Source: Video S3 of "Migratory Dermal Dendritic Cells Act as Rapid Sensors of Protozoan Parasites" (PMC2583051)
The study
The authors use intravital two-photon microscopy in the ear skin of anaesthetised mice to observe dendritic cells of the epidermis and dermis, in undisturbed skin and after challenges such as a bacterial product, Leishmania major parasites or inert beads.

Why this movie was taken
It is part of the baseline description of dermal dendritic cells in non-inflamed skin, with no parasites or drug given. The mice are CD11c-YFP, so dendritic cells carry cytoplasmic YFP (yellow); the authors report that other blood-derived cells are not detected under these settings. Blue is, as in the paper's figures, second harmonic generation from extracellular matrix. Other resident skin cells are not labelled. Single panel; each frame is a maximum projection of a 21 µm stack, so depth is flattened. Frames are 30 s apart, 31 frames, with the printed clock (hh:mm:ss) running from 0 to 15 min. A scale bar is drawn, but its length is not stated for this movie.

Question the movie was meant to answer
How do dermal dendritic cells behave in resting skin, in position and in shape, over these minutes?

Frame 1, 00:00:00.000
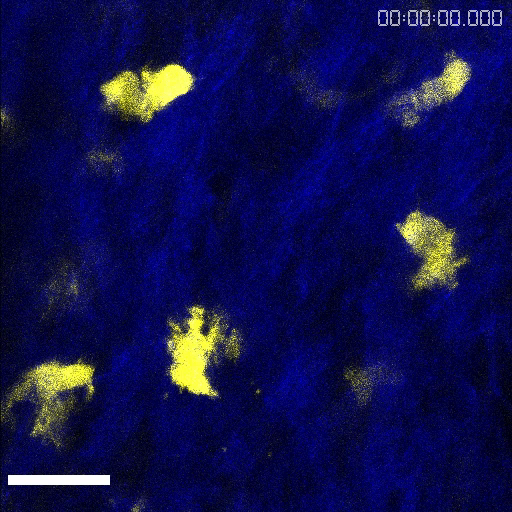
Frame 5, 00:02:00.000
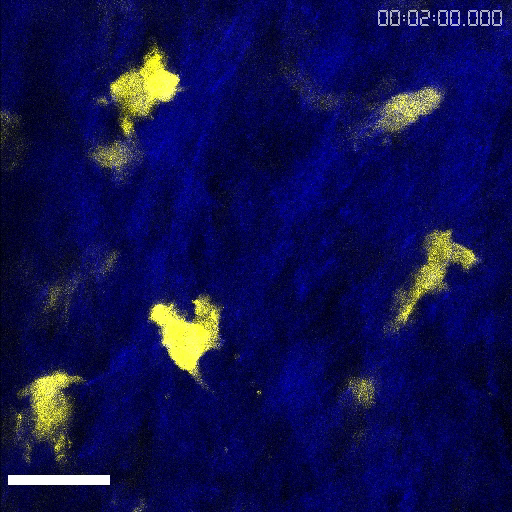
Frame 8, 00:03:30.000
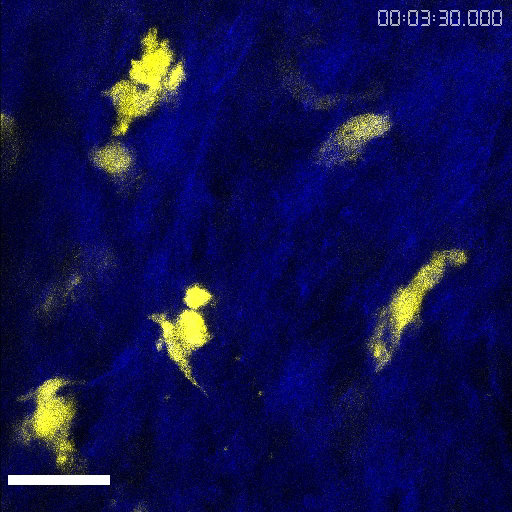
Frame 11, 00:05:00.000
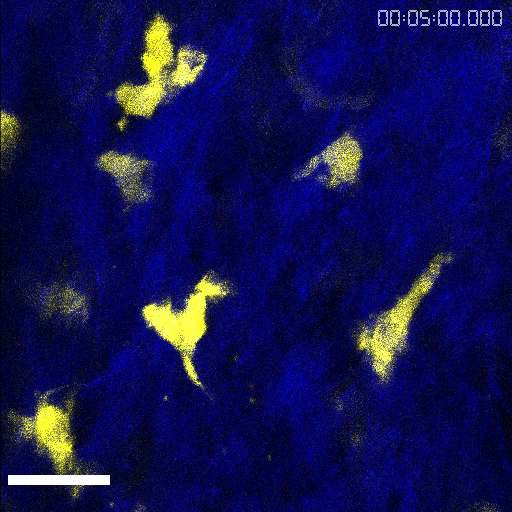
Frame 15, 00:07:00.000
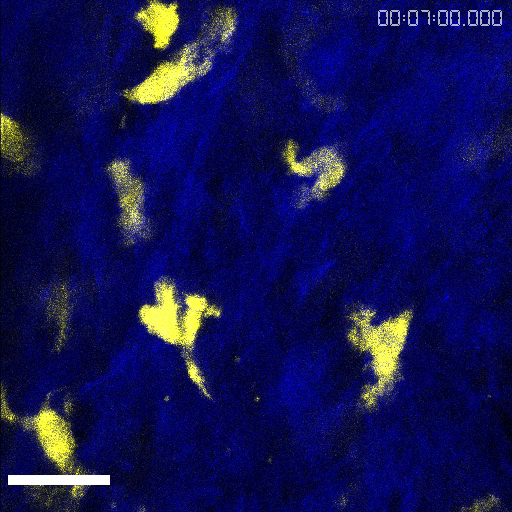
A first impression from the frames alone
Four dermal dendritic cells starting far apart converge on the same patch of resting dermis. The notes say the field has no common direction, but opposite headings can still point to one place. The elongated and slender cells come in from one side, the L-shaped cell from the other, and the finger-like cell reverses its front toward the gap between them. By eye, every pairwise distance among the four falls, with the mean dropping from roughly 2.7 to 1.3 scale-bar lengths. By 15 min they form a loose chain, nearly end to end. Chance in a small sample is possible, as is selection: cells that left were not counted, and the departing cell and the stalled cell do not join. A local attractant, a follicle or vessel, or a small laser-induced lesion could also draw cells together, and the last would matter for calling this skin undisturbed.

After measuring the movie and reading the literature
Wandering skin immune cells drift together, possibly chance
In one 15-minute movie of resting mouse skin, four chosen crawling dendritic cells end up much closer together, but only three of them approach a shared spot, and chance crossing of paths in a small field has not been ruled out.

First, what is missing: depth, longer recording, vessel labels and a second multi-cell resting movie were not available, so the cause cannot be tested here. No negative control movie was measured.

The question was whether four dendritic cells in resting dermis gather on one patch, or happen to cross paths.

The drawing-together is real in the projected image. All six pairs end closer, and the mean distance falls from 2.71 to 1.23 scale-bar lengths, about 68 to 31 µm using the 25 µm bar printed for the same field in Figure 3A. Drift cannot produce this. The first reader's numbers were right.

A common target is less clear. Three of the four cells approach the shared centre, itself defined afterwards; the finger-like cell ends farther from it. Of nine tracked cells five end nearer and four farther. If the last 2.5 min of motion continued, the group would be spreading again within 5 min. Two of the four slow at the end, which would suit arrival; two do not.

Chance is a strong competitor, though not proven. With randomised headings and cells kept in view, the named four give p = 0.039, and allowing for their choice from eight, 0.091; whole-movie cells give 0.15 to 0.32 and the authors' five tracked cells 0.37. Against my reading, letting cells leave the field gives 0.007 for the four and 0.030 for the best four of eight. The test detects simulated attraction in little over half of trials, so attraction is not excluded.

A second resting field, printed with tracks in Figure S2, also contracts, p about 0.02 to 0.03; combined with this movie, 0.051 or 0.015 depending on the sets used. Those positions were read by eye from cells that the authors selected. This is the main outside hint in favour.

A micro-lesion seems unlikely: collagen signal at the patch is not lost and the specks are there from the start. Background yellow there does rise slightly, beside arriving cells. Vessels and lymphatics are unlabelled, and the L-shaped cell probably rises into the slab early on.

The paper prints this field, with tracks for three of the four cells, as steady-state crawling. The passages read do not mention convergence. They show that displacement needs Gαi signalling, which makes guidance plausible, but not towards one place. My searches found no report of such gathering in resting dermis.

Verdict: observation confirmed in one movie, meaning undecided; most likely ordinary crawling, already known, in a small and selected sample.

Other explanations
1. Shared local attractant, vessel or lymphatic (about 15%). For: B stays inward in 6 of 6 windows (cosine 0.86 to 1.00), D in 6 of 6 (0.44 to 1.00), and C in the last 3 (0.69 to 0.98); PTX cuts displacement, so chemoattractant receptors act on these cells; both resting fields contract (p 0.051 or 0.015). Against: A ends farther from the patch; E, H and F1 do not join; no follicle-like dark disc at the patch, while follicles are plain in S6, S7 and Figure S2. Vessels and lymphatics are unlabelled: untested.
2. Laser or mechanical micro-lesion (about 4%). Against: SHG at the patch goes 78 to 85, no loss; specks are present from the start; these cells keep crawling although danger signals arrest them. For: background yellow at the patch rises 1 to 9, against 6 or less at the end in four other areas, and SHG there rises less than in all four; the measuring box borders arriving cells, so this is ambiguous.
3. Cell-to-cell attraction (about 5%). BD falls to 12 µm with touching outlines at frame 31, but depth is flattened, so contact is not shown.
4. Flattened depth making separated cells look close, as the whole cause (about 6%): untested; D seems to change depth. Drift is excluded.

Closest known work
Nearest opened: PMC2583051 (source; passages and figures): the same field, steady-state crawling that depends on Gαi. Left as new: only the measured drawing-together of four chosen cells, not shown to exceed chance.
PMC3581585 (opened, passages): dermal dendritic cells patrolling ear dermis and leukocytes moving towards CCL21-rich regions; a real attractant case, but exposed, immunolabelled skin with a mapped chemokine.
PMC7660907 (opened, passages): neutrophils swarming to a presumed vascular wound after sand fly bite; damage-driven convergence, but other cells and a wound.
PMC12882814 (not opened): perivascular clusters of CCR7+ dendritic cells in tumours. PMC6440485 (not opened): dendritic cells clustering inside lymphatics of inflamed ear skin. PMC8648768 (not opened): its reference list names the study of macrophages cloaking microlesions.
No paper on convergence of dendritic cells in resting dermis came up in seven searches of titles and abstracts.

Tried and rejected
- First automatic tracker lost D (it jumped to the upper pair) and was discarded; replaced by waypoint-seeded tracking.
- First run of the chance test returned no output; rewritten.
- Drift and repeated frames as causes: rejected. Follicle at the patch: none seen. Lesion: no SHG loss.
- Leave-one-out, in view: dropping A p = 0.044, B 0.138, C 0.115, D 0.065.
- Figure S2 coordinates were read by eye, include only cells the authors chose to track, and one track at the right edge was left out; its p values should not be taken at face value.
- Many variants of the chance test were run; none is corrected for that, and all are reported.
- LPS movies were not measured as negative controls because the cells there mostly do not travel; S5 was not viewed.

